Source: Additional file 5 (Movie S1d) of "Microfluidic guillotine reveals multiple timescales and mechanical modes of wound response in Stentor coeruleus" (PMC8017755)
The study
The authors push single cells of Stentor coeruleus, a large free-living ciliate covered in cilia, through a microfluidic channel with a blade (a "guillotine") that cuts each cell lengthwise, and study how the wounded cells respond. A slower flow (Regime 1) gives cleaner cuts; a faster flow (Regime 2, about 6.3 cm/s at each blade) tears the cells and wounds them more severely.

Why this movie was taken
It is part of the basic description of how cells behave just after wounding. It shows cells cut in Regime 2; the caption mentions no drug treatment, so they are presumably untreated, in spring water. Imaging is high-speed brightfield (20-100 frames per second) on an inverted microscope, with no fluorescent marker. Cells were filmed either in the device's well before the outlet or in a coverslip well; which one is not stated. The file holds two observations, probably one after the other, so the printed clock (seconds) may restart. Scale bar 200 µm.

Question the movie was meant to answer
How do severely wounded cells move and change shape in the seconds to minutes after the cut?

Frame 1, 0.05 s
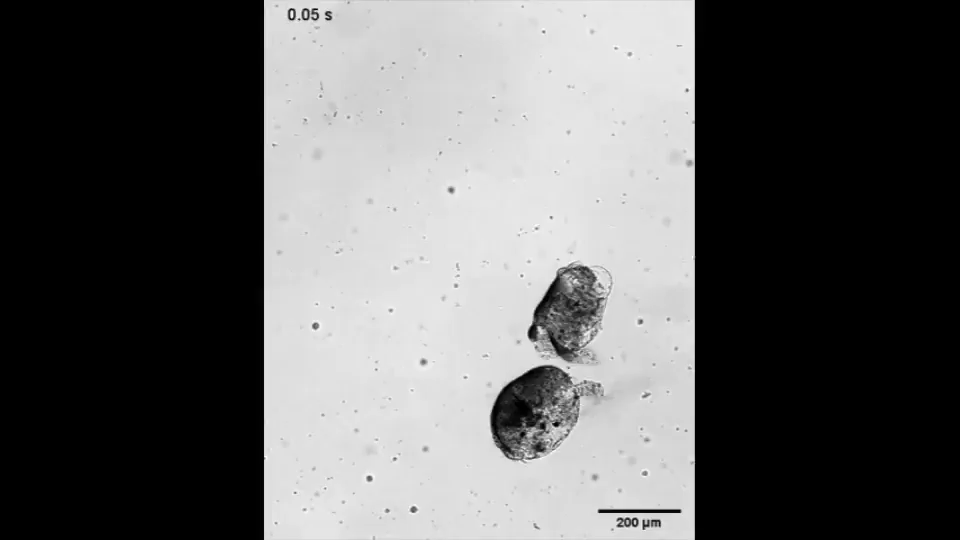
Each body here is *Stentor* cytoplasm wrapped in a ciliated cortex. Normally the cell is a trumpet up to about a millimetre long. Body cilia propel it, and a band of oral membranelles sweeps food to the mouth. Microtubule bundles under the ciliary rows support its extended form, while calcium-triggered myonemes can shorten it within milliseconds. A string-like macronucleus and high ploidy let even fragments regenerate, provided they first stop losing cytoplasm and reseal. The experiment asks how a badly torn cell moves and changes shape during that critical period.

The two bodies, probably halves of one cell though the frame cannot prove it, are compact, roughly 200 µm long, with no trumpet form. That fits contraction, probably driven by calcium entering through the wound, plus loss of volume. The cortex is visibly breached: the lower body extrudes a granular tongue of cytoplasm through a narrow neck, with a faint haze beyond it that may be escaped material. The upper body has ragged cytoplasmic flaps at one end and clear, thin-walled blebs at the other, where membrane has probably lifted off the cortex. The dense, dark sides suggest pigmented cortex or thicker cytoplasm remains there. Ciliary beating cannot be judged from one still.

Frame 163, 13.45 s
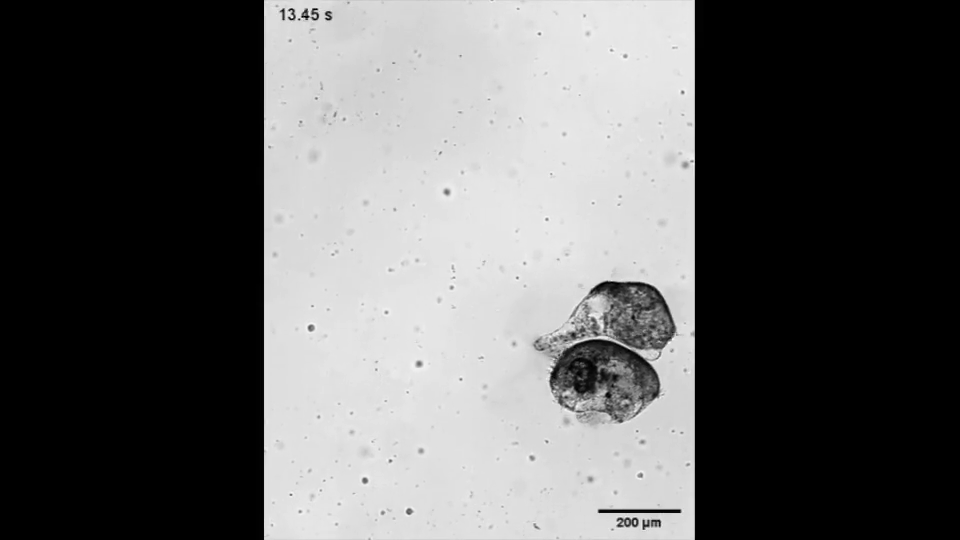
Both bodies are motile despite open-looking wounds, so enough cortex and ATP supply survives to drive their cilia. The lower body, now visibly fringed with cilia, turns steadily in one direction, about three-quarters of a turn after 4.5 s, along a curved path that brings it back against its neighbour. Between about 7.5 and 12 s that path is an orbit around its own spilled cytoplasm: the extruded tongue rounds into a smooth-edged bulb that stays within about 15 µm of one spot relative to the suspended debris while the body swings around it. The bulb is therefore probably stuck to the glass and acts as a tether, which would turn forward ciliary thrust into circling, although lopsided thrust and the normal rotation of swimming *Stentor* may add to it. After about 12 s, as the body meets its neighbour, the bulb is displaced by roughly 50 µm, so this hold yields under load. The bulb's smooth edge suggests a membrane bounds it, but does not prove resealing.

The upper body rolls almost in place until about 9 s, then moves off while its ragged flaps stay behind and draw out into a granular tail roughly 150 µm long. From about 12 s the tail tip hardly moves relative to the debris, so adhesion probably stretches this soft, poorly supported cytoplasm; active extension is less likely. Haze near the tail may be continuing leakage.

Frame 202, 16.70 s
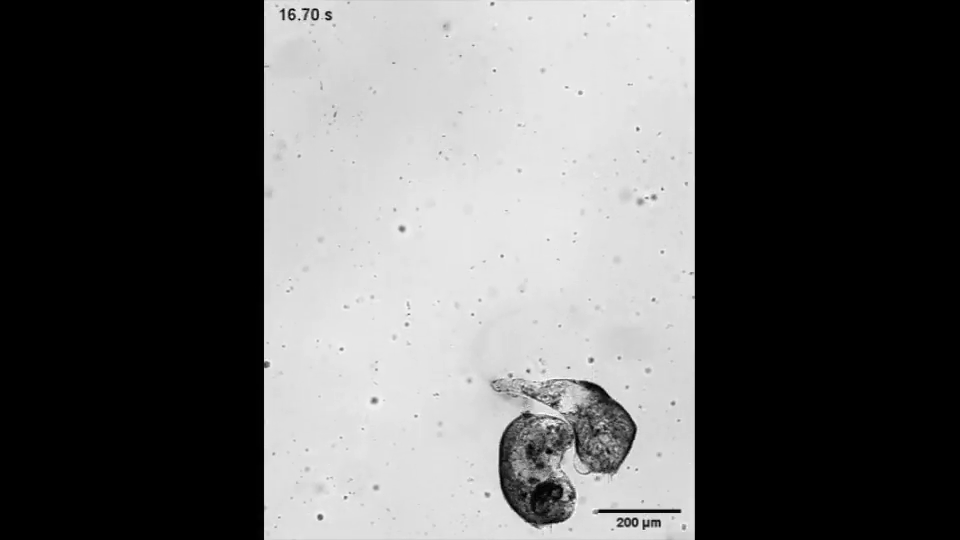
The lower body folds around its wounded side. Between about 14.5 and 15.75 s it changes from a compact oval into a kidney shape, with the convex side dark-edged and the thin-walled torn side drawn into a notch. Shortening or tension in the surviving cortex, perhaps from myonemes, could bring the wound edges together; in other work, bisected *Stentor* fragments curl about the cut, and a laser-wounded cell curls over its wound (PMC11018760). But the body is also turning, about a quarter turn, so rolling could simply expose an existing concavity. The pale bulb outside the notch is not visibly drawn in: it holds roughly its place beside the debris while the body slides over it, and by about 15.5 s it can no longer be seen. Closure is not shown.

The upper body swings in the opposite sense around its tail, whose tip stays within a few micrometres of one spot relative to the debris, so its spilled cytoplasm already anchors it. The two bodies stay in contact, probably through ciliary thrust and mutual drag, though sticky cytoplasm may also join them. The granular tail remains extended, perhaps slightly longer, and the clear bleb persists, so cytoplasm is not yet being retrieved. The debris shifts uniformly after 15.75 s, so much of the apparent travel is stage movement.

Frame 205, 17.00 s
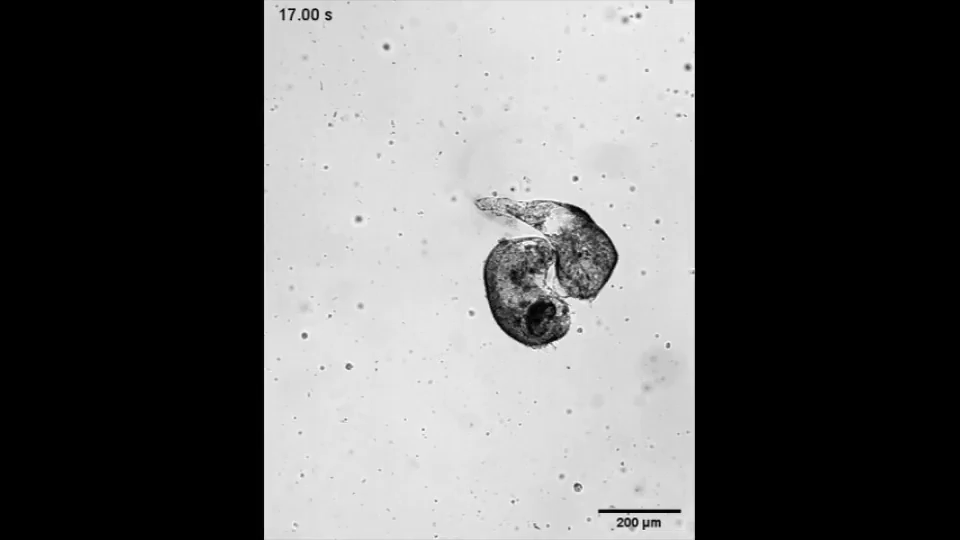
Neither wound visibly advances toward closure in this 0.3 s, but the cortical cilia keep both bodies moving. Almost all of the apparent travel is shared by the suspended debris, so it is probably stage movement. Relative to the debris, the kidney-shaped body turns about 10° in the same direction as before, close to its earlier rate. Its notch and dark internal mass turn with it largely as a unit, pointing to ciliary rotation rather than new folding or cytoplasmic streaming. Cilia project from its outer surface.

The turn swings one lobe against the neighbour, leaving the neighbour's thin-walled bleb crowded into the notch. The gap therefore looks narrower because two bodies meet there, not because one wound has clearly drawn shut.

The tailed body counter-rotates only a few degrees. Its tail tip barely moves relative to the debris and the tail does not measurably lengthen, so little stretching occurs here. The extruded cytoplasm is neither visibly shed nor retrieved.

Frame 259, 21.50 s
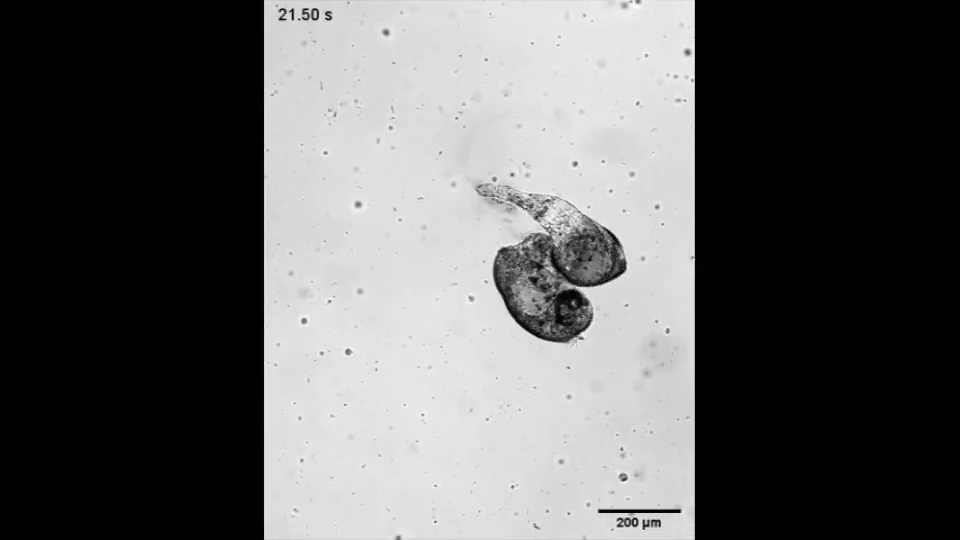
The tailed body now behaves as if tethered by its extruded cytoplasm. The tail tip stays fixed relative to the suspended debris while the body swings into line with it and draws out into a taper, its full span rising roughly 10%. The pale neck lengthens most, so thrust from cilia on the intact cortex is probably pulling on weakly supported cytoplasm stuck to the glass. This favours adhesion over simple drag. Late on, its internal pattern changes and a dark rim encircles its far end, more likely rolling or tilting than remodelling.

The kidney-shaped body still has projecting cilia, but its turning slows sharply, to about 15° over the whole interval, as the two bodies wedge together. By about 19–20 s their forward travel stalls and slightly reverses. The clear gap in the notch disappears because the neighbour's rounded end fills it, so healing cannot be inferred. Wispy haze beside the upper lobe could be cilia or leaking cytoplasm. The tail is not retrieved.

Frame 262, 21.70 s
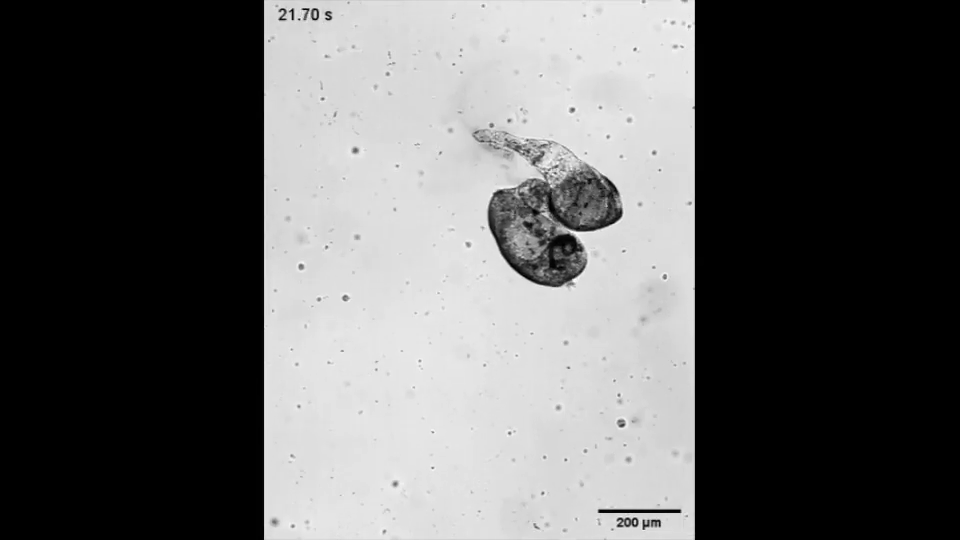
The wounded system is essentially unchanged over this 0.2 s, as expected if resealing and retrieval of cytoplasm are slower than ciliary movement. The tailed body remains tethered: its tail tip moves exactly with the debris, whose large shared displacement is stage movement, and the tail neither lengthens nor is retrieved. The body's outline also holds, so any pull from its cilia is probably close to balanced by the anchored cytoplasm. Its granule pattern looks somewhat different inside that steady outline, which could reflect slight rolling, cytoplasmic movement or a focus change.

The kidney-shaped body slips only about 5–10 µm relative to the debris, with little turning, and keeps its ciliary tuft. Its upper lobe now reads as a rounder knob, and a pale strip shows along part of the contact with its neighbour. Slight tilting could expose both. The distinct boundary suggests the bodies are pressed together rather than fused, but it shows no wound closure.

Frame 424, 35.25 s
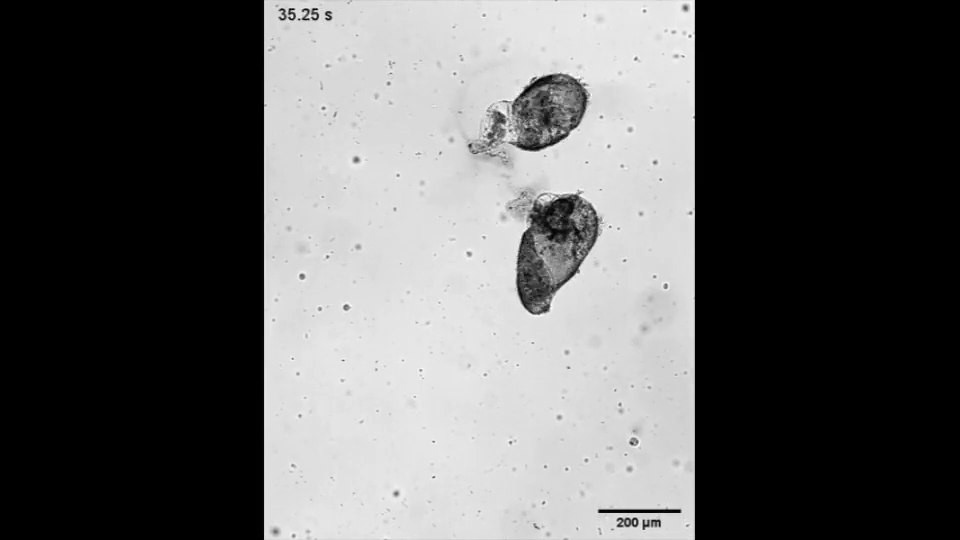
Both fragments are now held by their own spilled cytoplasm, while cilia on the surviving cortex drive them around these anchors. The tailed body pivots through more than a right angle by 26 s, swings back by about 31 s and then partly returns, yet its tail tip stays fixed relative to the debris. This strengthens the adhesion reading.

Its drawn-out neck shortens, mostly by 24 s. The whole span falls from about 410 to 240 µm by 28 s, then recovers to about 320 µm. Elastic recoil, slackened ciliary pull or partial retrieval could each explain this. Granular cytoplasm remains outside the dark cortex within a clear, probably membrane-bounded blister.

The other body breaks free of the wedge and turns rapidly in the opposite sense to its earlier circling until about 28 s. As it turns, a granular plume comes into view at its wound from about 27.2 s, within roughly 30 µm of where its bulb was last seen near 14 s. The plume is therefore probably the same extruded cytoplasm, hidden beneath the body in between, and the body probably never lost this tether. The plume then stays in place while turning slows and partly reverses. The body is now teardrop-shaped with its notch gone, so the earlier fold did not close the wound.

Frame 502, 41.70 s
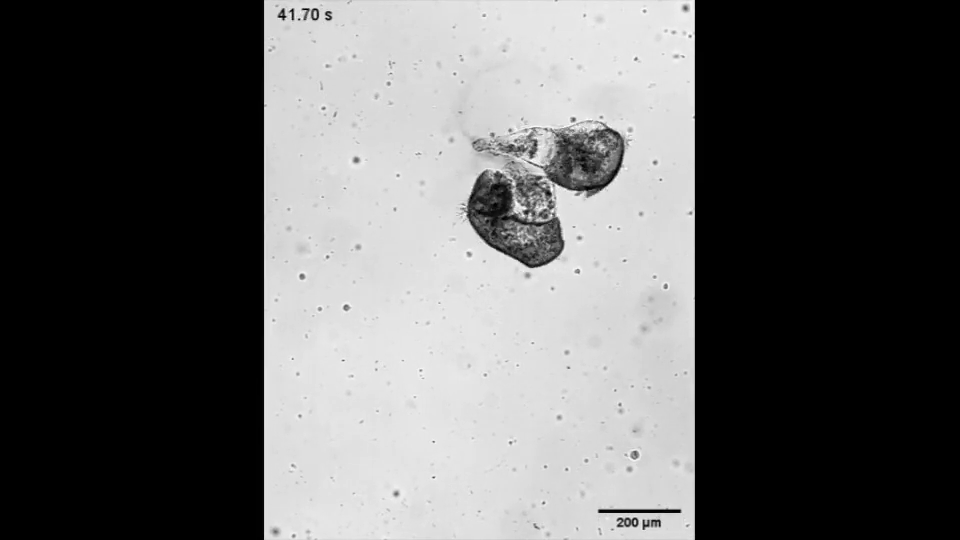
Cilia keep both fragments pivoting on their spilled cytoplasm, and one anchor slips without letting go. The suspended debris is stationary, so these movements are the cells' own. The lower body swings more than 90° one way by about 39.5 s with its plume in place, then turns back by a similar angle while the plume, still joined to the torn side, is carried roughly 80 µm, mostly between 40.2 and 41.7 s. Its tether has therefore probably peeled partly off the glass under ciliary load. The turning exposes a pale, thin-walled bulge of cytoplasm with dark inclusions, cupped by a C of dark cortex. Rolling could reveal it, but the wound side clearly still lacks normal cortex.

The tailed body's tip stays fixed as the body swings across and back. After 40.75 s its span jumps from about 290 to 370 µm as the blister draws into a taper, probably through ciliary thrust, perhaps helped by its neighbour pushing. Such quick re-extension suggests the earlier shortening was mostly slack or recoil rather than lasting retrieval. Neither wound has visibly closed.

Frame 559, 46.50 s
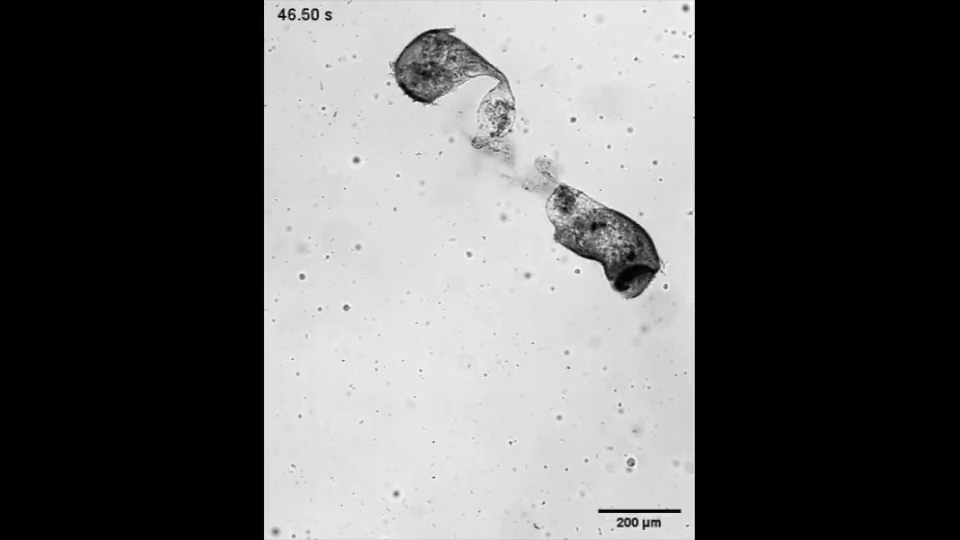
Each fragment now pulls away from its own spilled cytoplasm, with cilia on intact cortex probably supplying the force. The debris stays still, so the movement is the cells' own. The tailed body swings through more than a right angle about its fixed tip, then bends back. Its cortex draws into a thin dark stalk, while the granular blister rounds into a bulb. Bending and tension, perhaps with twisting, could lead to pinching off, but the bulb is still attached and not retrieved.

The lower body turns more than 150°, leaves its neighbour by about 45 s and lengthens by roughly a quarter as it narrows. Its ciliated end, with a dark crescent that may be inrolled cortex or oral structure, leads. The pale, torn end trails, joined by a narrow point to its plume. The plume reappears roughly 50 µm from its place at 41.7 s and then holds still, so the spilled material has slipped again but still anchors the fragment. Clean separation argues against fusion between the bodies. Granular haze left between them is probably lost cytoplasm.

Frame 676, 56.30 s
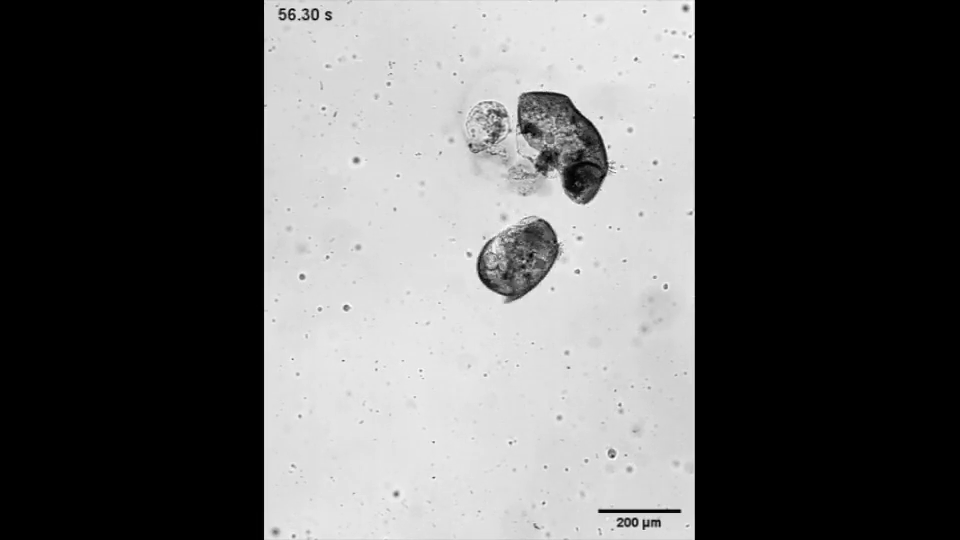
The tailed fragment tears free of its spilled cytoplasm, shedding damaged material instead of retrieving it. At 48.5 s its cortex is still drawn into a thin stalk joined to the granular bulb. By 48.8 s the stalk has parted, leaving the bulb, about 105 µm across, in place. Ciliary pull against this anchor probably thinned the neck until it broke; twisting may have helped. The bulb rounds up and keeps its contents, so membrane probably bounds it. On the cell, the stalk remnant is a long spike that shrinks to a small point by 51.30 s, suggesting recoil or contraction. The fragment rounds up to roughly 230 by 160 µm and swims away, pausing against its neighbour. It shows no obvious leak, as expected if the neck pinched shut, but at 55–56 s one stretch of its margin is pale and thin-walled, so damage remains away from the stalk and sealing is unproven.

The other fragment still swings about its fixed plume. From 52.95 s its dark cortex bends around the pale bulge, forming a C by 56.30 s. Cortical contraction or tether tension could fold it, but a dark clump and clear blister still protrude, so its wound remains open-looking.

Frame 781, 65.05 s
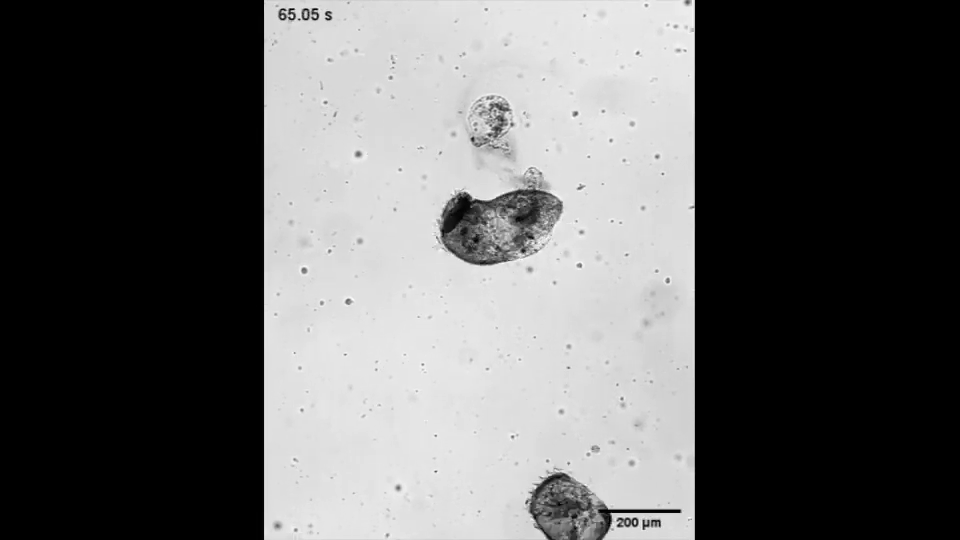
The plume-anchored fragment now presents a much more continuous cortex, while its freed neighbour swims independently. The anchored fragment's C opens by 57.75 s. Its dark clump and clear blister become less prominent and are no longer evident by 62 s. Cortical contraction or retrieval could have drawn them in, but the fragment is rolling, and a pale stretch of margin at 65.05 s may be the wound seen from another side.

Its dark end first shows a coil, then a cilia-fringed oval plate as it tilts. This is probably the oral apparatus, with its membranelle band, rather than the inrolled cortex I considered earlier. From 60.75 s the body pivots roughly 100° beside the plume, which shifts only slightly and still touches it, so the tether probably persists.

The other fragment loses its spike by about 58 s, but a thin-walled pale bleb stands out from one flank at 57–59 s and then passes from view as the fragment rolls. It bumps its neighbour around 59 s without sticking, then swims off at nearly 300 µm/s, partly outside the field. The lost spike and lack of visible leakage fit resealing at the torn neck; the bleb shows that part of its surface is still not normal cortex. Its shed bulb stays round, with its contents still inside.

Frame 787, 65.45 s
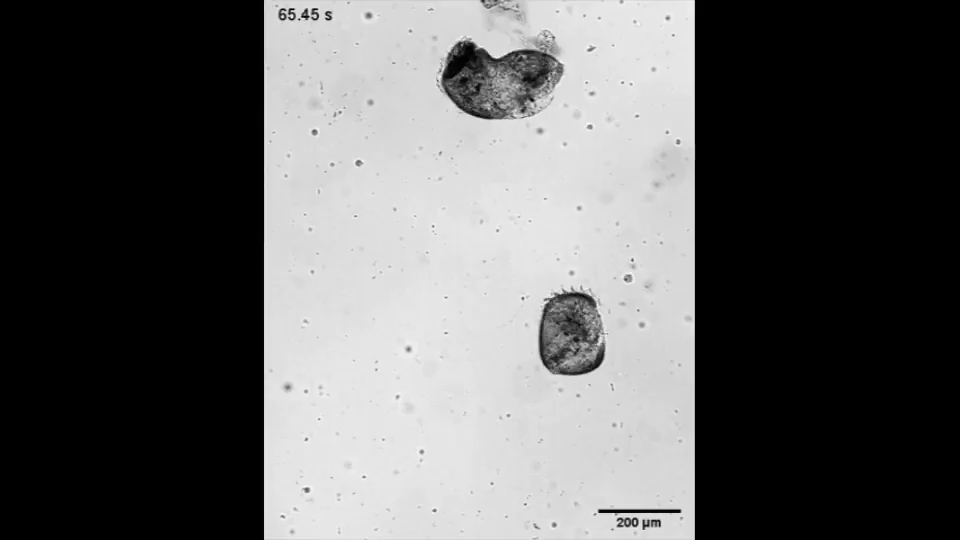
The freed fragment swims strongly as a self-contained cell piece, so enough of its cortex survives for directed propulsion only about 17 s after it tore loose. Measured against the debris, since most of the apparent shift is stage movement, it covers about 100 µm in 0.4 s at a fairly steady 250 µm/s. A crest of long cilia leads, and its heading turns roughly 30°, now back toward its neighbour. Those stout cilia could be remaining oral membranelles. Now wholly in view, it is a blunt oval about 200 µm long with no spike, trailing cytoplasm or visible leak. This fits resealing without proving it, since the dark rim is interrupted along one side, where the margin is paler.

The other fragment slips about 20 µm, oral end first, while its plume stays fixed. The plume's contact thus shifts toward the fragment's opposite end, so the two may merely overlap or be loosely joined, making my tether reading less certain. Its saddle behind the oral plate deepens, through bending or slight rolling, and its pale margin persists, so closure remains unproven.

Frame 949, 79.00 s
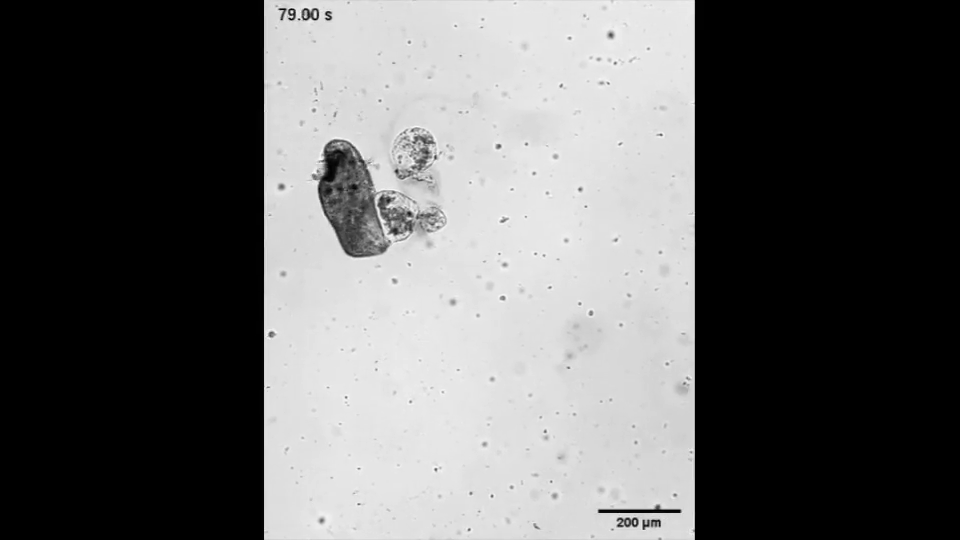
The anchored fragment stretches against its tether, showing that its wound never closed. By about 66.5 s a clear blister with dark clumps again fills its torn end. The more continuous cortex I described at 65 s was therefore a viewing effect of rolling, and the blister had not been retrieved. The fragment lengthens from about 300 to 430 µm by 72 s, its cilia-fringed oral end pulling away, probably through ciliary thrust and relaxation of the earlier bend. A thin neck joining the blister to the fixed plume settles my doubt about the tether.

After 74.5 s the fragment swings back and the blister rounds into a roughly 100 µm sac, lying by 79 s against the flank of a dark cortex that now looks closed at its rear. The sac's base may be narrowing toward pinching off, as in its neighbour, but overlap could look the same.

The freed fragment turns over at about 66.5–68 s and shows a pale, flattened, rough-edged flank without the dark cortical rim. It swims on with no trailing cytoplasm, so membrane may cover this area, but its cortex is plainly not restored. It then swims in and out of view. Its shed bulb keeps its size and contents.

